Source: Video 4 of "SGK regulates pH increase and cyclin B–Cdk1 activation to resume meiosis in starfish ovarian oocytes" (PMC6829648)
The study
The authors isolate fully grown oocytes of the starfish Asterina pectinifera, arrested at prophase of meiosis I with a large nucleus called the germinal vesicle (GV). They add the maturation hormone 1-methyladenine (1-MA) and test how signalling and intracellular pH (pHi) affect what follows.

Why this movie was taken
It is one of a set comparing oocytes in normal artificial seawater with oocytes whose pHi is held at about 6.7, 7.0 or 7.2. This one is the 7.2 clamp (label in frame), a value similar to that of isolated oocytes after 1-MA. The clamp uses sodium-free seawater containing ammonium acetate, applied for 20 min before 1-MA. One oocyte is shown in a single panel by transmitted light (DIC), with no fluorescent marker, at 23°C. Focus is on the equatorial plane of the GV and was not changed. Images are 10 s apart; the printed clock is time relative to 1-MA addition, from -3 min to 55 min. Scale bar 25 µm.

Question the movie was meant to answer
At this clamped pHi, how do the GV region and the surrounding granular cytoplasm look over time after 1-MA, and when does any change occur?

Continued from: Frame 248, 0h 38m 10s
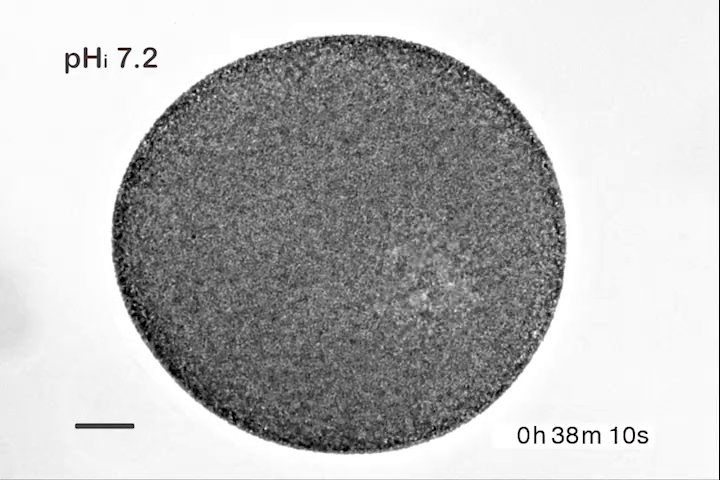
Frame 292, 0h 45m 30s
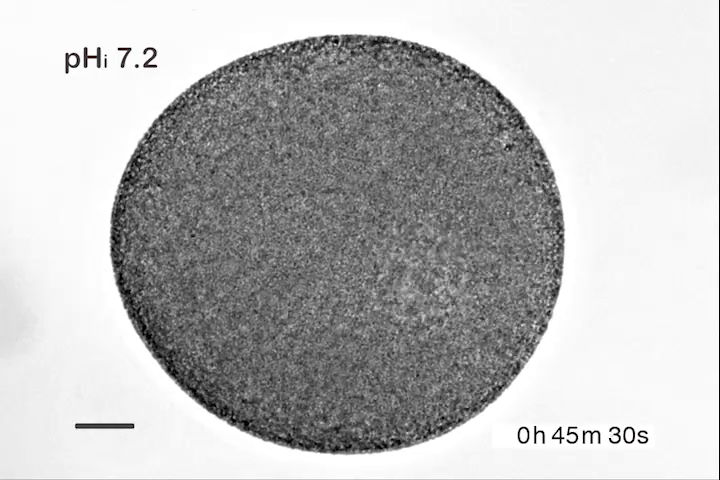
The oocyte is slowly finishing the mixing of nuclear remnant and granular cytoplasm, now about 32 min after envelope failure. Pale patches keep changing shape, but the zone as a whole dims slowly, losing about a quarter of its remaining extra brightness since 38 min. By 45 min 30 s the brightest islands have given way to a finer, fainter mottling over roughly the same 35–40 µm area. The last cohesive gel is probably being broken into pieces near granule size, although a slight focus change could also soften them.

The pale zone stays in place relative to the animal cortex, so slow local mixing fits better than bulk transport. The vegetal inclusion also holds its position, and the granules show no directed streaming.

The oocyte keeps its shape and forms no polar body. In other starfish work, polar body formation accompanies a surface contraction wave some 40–55 min after envelope breakdown (PMC5636809), so its absence now does not imply that meiosis has stalled.

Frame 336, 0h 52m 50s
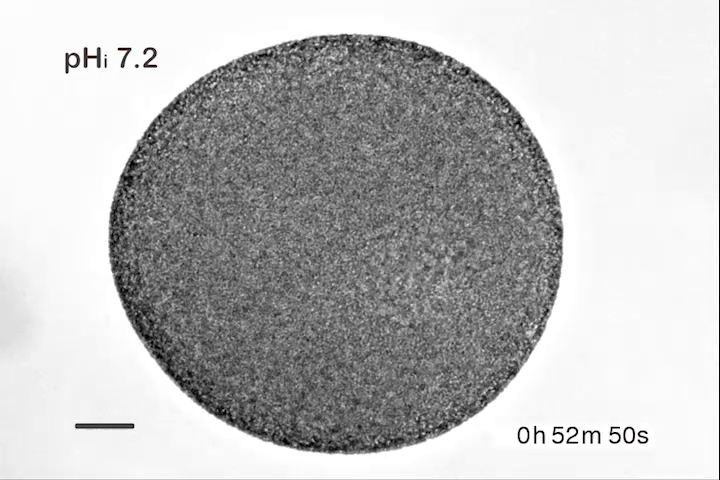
The oocyte continues to blend the last of its nuclear remnant into the cytoplasm, now nearly 40 min after envelope failure, but progress is very slow. The pale mottling brightens and dims between 46 and 52 min. By 52 min 50 s it is somewhat fainter overall, yet still occupies much the same place and area. A zone slightly poorer in yolk therefore outlasts any visible coherent gel. Without obvious streaming to stir it, local granule movement is probably all that evens it out. Small focus changes could account for the short-term variation.

The cell drifts less than 1 µm and keeps its outline, with no polar body or contraction wave. A tiny pale spot beneath the cortex on the animal side is visible late in the interval. It could be a yolk-poor patch, and it is too small and brief to call a spindle site. In other starfish work, the meiosis I spindle assembles at this cortex around this stage, so progress may be hidden rather than halted.

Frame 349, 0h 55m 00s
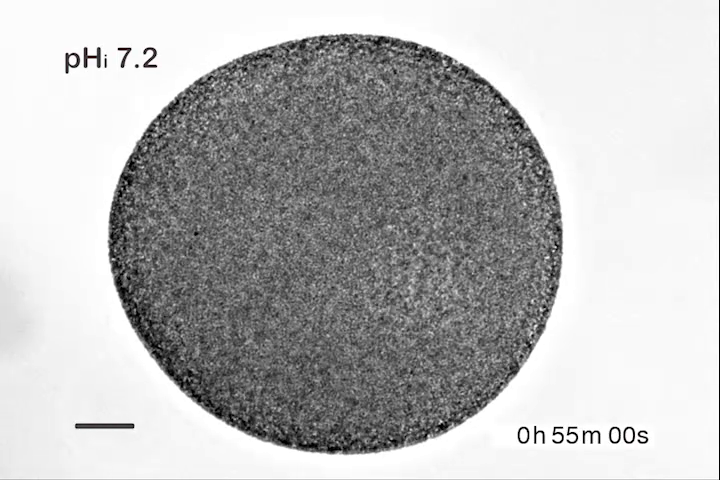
The oocyte barely changes over the last two minutes, ending about 42 min after envelope failure with its nuclear remnant not quite blended away. Faint pale mottling still marks the former GV over roughly 35–40 µm. It fluctuates without further decline or movement toward the animal cortex, so a slightly yolk-poor zone persists and mixing is probably limited to small local granule movements.

The dark inclusion in the vegetal cytoplasm holds its position, which supports the absence of streaming. The pale spot beneath the animal cortex does not persist, so it gives no evidence of a spindle. No polar body forms before the recording ends. In other starfish work, the contraction wave that accompanies it passes some 40–55 min after breakdown (PMC5636809), so the recording stops about when it would start, and meiotic progress beyond breakdown remains unseen.

In this oocyte at pHi 7.2, then, hormone led to abrupt envelope failure near 13 min, while granular cytoplasm took tens of minutes to mix into the nuclear space. Breaking the barrier and dispersing a cohesive nucleoplasm are thus visibly separate steps, but pHi's role requires the other clamps.

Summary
A starfish oocyte at prophase arrest keeps its chromosomes in a large GV whose envelope excludes yolk granules. From other work, 1-MA acts through Gβγ, PI3K and SGK to activate cyclin B–Cdk1 (PMC7072822), which dismantles that envelope. Here the clamp alone does not visibly open the GV during the 3 min before hormone, and the GV stays closed, about 74 µm across, for roughly 13 min after it. The sharp rim then disappears between about 13 min 00 s and 13 min 20 s. Nearby granular cytoplasm converges inward, reducing the clear region to about 66 µm at 14 min, 55–60 µm at 15 min 50 s and 51–53 µm at 18 min 30 s, where it pauses until about 22 min. The nucleolus loses contrast progressively from breakdown, its interior paling first, and its last outline is gone by about 23 min 30 s. The remnant shrinks to about 40 µm by 30 min 50 s and splits into islands from about 34 min 30 s. Faint mottling persists at 55 min. No polar body or spindle is seen.

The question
The movie answers clearly for this oocyte. At -3 min and 6 min 30 s the GV is smooth, clear and sharply bounded, surrounded by evenly granular cytoplasm. Breakdown begins near 13 min, when the rim is lost. By 15 min 50 s the clear area has a ragged border and is smaller, and by 23 min 30 s it is smaller still, without a clear nucleolus. By about 38 min granules fill the whole former GV, which remains a faint, yolk-poor patch at 55 min. Cytoplasm far from the GV keeps its even texture without streaming. In the companion movies, one oocyte each, the rim is lost near 14 min in normal seawater, 15 min at pHi 7.0 and about 20 min at 6.7. The pale patch is nearly gone by about 37 min in seawater, but still clear at 55 min at pHi 7.0 and at 80 min at 6.7. Granule mixing therefore appears to depend on pHi more than breakdown does, but more oocytes are needed.

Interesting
First, the nucleolus outlasts the envelope but starts to fade with it. It loses over half its contrast within about 3 min, hollows into a shell of unchanged diameter, and vanishes 9–10 min after breakdown. Its core may lose material before its shell. I am fairly sure of the timing, and the pHi 7.0 oocyte follows a similar course; the cause is a guess, and focus is fixed. Tagging core and shell nucleolar proteins in z-stacks and inhibiting Cdk1 just after envelope loss would test this.

Second, the exposed nucleoplasm excludes granules in stages: rapid shrinkage with granules drifting inward at 0.5–1 µm/min, a pause from about 18 to 22 min, then slow convergence and fragmentation. The nucleolus shifts about 3 µm toward the animal pole during the rapid stage, which falls within the 2–8 min of actin-network contraction known from other starfish work (PMC5788506). Contraction of such a network, or a cohesive gel resisting entry, could contribute. The staging is moderately certain, the cause a guess. Imaging labelled actin with different-sized dextrans, with and without latrunculin, would separate them.

Third, before breakdown the nucleolus shifts about 6 µm toward the GV centre by 6 min 30 s, then ends about 5 µm off-centre again, while the GV moves about 2 µm toward the animal cortex and back. This could reflect early nuclear reorganisation, but a reversible roll or GV rotation is at least as plausible, so confidence is low. Tracking nucleolus, chromosomes and envelope in 3D, with and without 1-MA, would decide.

